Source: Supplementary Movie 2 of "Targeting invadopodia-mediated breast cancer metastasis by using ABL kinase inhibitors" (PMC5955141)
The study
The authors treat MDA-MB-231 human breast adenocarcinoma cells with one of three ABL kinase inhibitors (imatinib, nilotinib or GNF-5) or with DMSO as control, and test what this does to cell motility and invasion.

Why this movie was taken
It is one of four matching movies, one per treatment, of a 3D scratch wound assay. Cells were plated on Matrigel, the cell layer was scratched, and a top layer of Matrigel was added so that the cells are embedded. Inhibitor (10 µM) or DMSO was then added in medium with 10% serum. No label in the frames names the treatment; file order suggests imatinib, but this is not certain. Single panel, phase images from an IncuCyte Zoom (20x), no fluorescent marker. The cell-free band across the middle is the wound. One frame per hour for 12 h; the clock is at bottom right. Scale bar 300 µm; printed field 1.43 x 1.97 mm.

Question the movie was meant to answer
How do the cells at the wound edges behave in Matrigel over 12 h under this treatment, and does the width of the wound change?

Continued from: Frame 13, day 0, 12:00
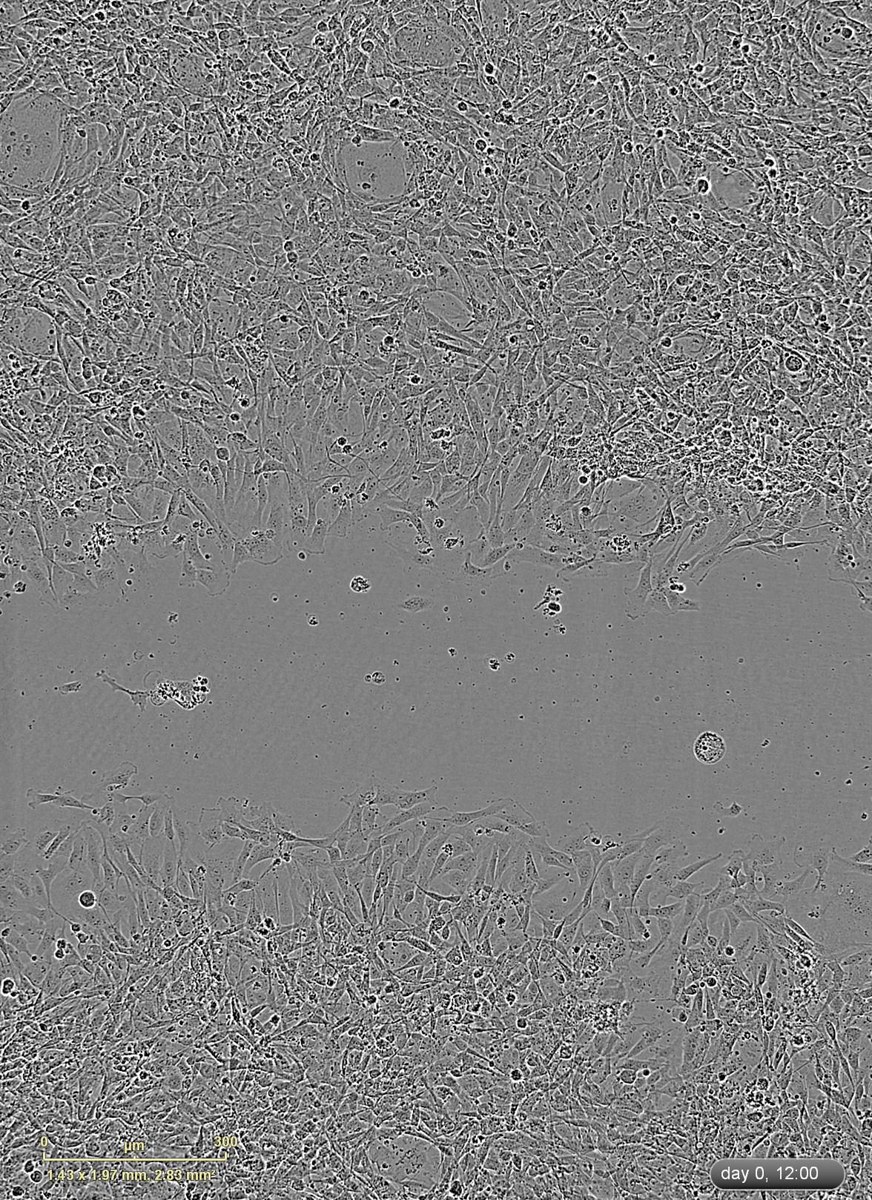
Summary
MDA-MB-231 cells cross the gap by extending lamellae, gripping matrix, and contracting and releasing their rear. Actin, integrins and actomyosin probably drive this, though none is labelled. At 0:00 about 0.7 mm separates two crowded layers. Both edges advance at a fairly steady pace, leaving about 0.6 mm at 5:00, 0.5 mm at 7:00, 0.46 mm at 9:00 and 0.4 mm at 12:00. The upper ridge loosens and shifts only about 40 µm while cells ahead of it fill the strip beyond; lower-edge cells form blunt lobes. The recessed central upper margin moves as fast as its flanks.

Isolated cells stretch, shorten and reverse, so polarity and adhesion turnover do not require neighbours. By 6:00 one small cell frees itself from a large flat cell and another from a mixed clump. The clump is stretched and recoils, and a giant cell behind the lower front collapses between 9:00 and 10:00.

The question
Edge cells keep protruding and migrating from both sides, and the wound narrows by roughly 40 to 45% without closing, about 12 to 14 µm per hour per edge. No slowing within the 12 h is clear. If inhibitor is present and active, a complete block of motility is excluded. In the matching movie that file order makes the DMSO control, the gap, measured the same way, narrows by about 0.39 mm in 12 h against 0.29 mm here; the other two movies give about 0.34 and 0.28 mm. Slower invasion here is therefore suggested, by about a quarter. It is not proven: each condition is one unlabelled field, and the control holds more rounded cells and starts with a narrower gap. In other work, nilotinib reduced migration and Matrigel invasion of MDA-MB-231 cells [PMC4372365]. The movie cannot separate invasion through gel from crawling between the two Matrigel layers, and crowding, occasional division and uptake of cells already in the wound could contribute.

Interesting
First, leaders mostly remain near or touching followers, despite these cells' weak adhesion, and the front keeps the outline left by the scratch. Broad, flat lamellae suggest guided crawling along the gel interface rather than individual 3D invasion. I am moderately sure of the behaviour, less so of the cause. Confocal z-stacks with labelled matrix, plus protease inhibition, would test this.

Second, one giant, probably polyploid, cell collapses between 9:00 and 10:00, and neighbours spread into much of its area by 12:00, while several other giant cells persist. Its loss could open space behind the front. Death is likely; a drug effect is unproven. DNA and caspase reporters, with DMSO counts, would test it.

Third, living cells appear to drag rounded bodies about. A lamella advances ahead of one end of the clump from 3:00 to 6:00, a taut strand follows at 7:00, and it recoils between 8:00 and 9:00; then a spindle cell at the other end reels the cluster in as their tether shortens by 11:00. I am sure of the deformation and fairly sure that motile cells at both ends pull. Membrane labelling, viability dye and myosin inhibition would tell.

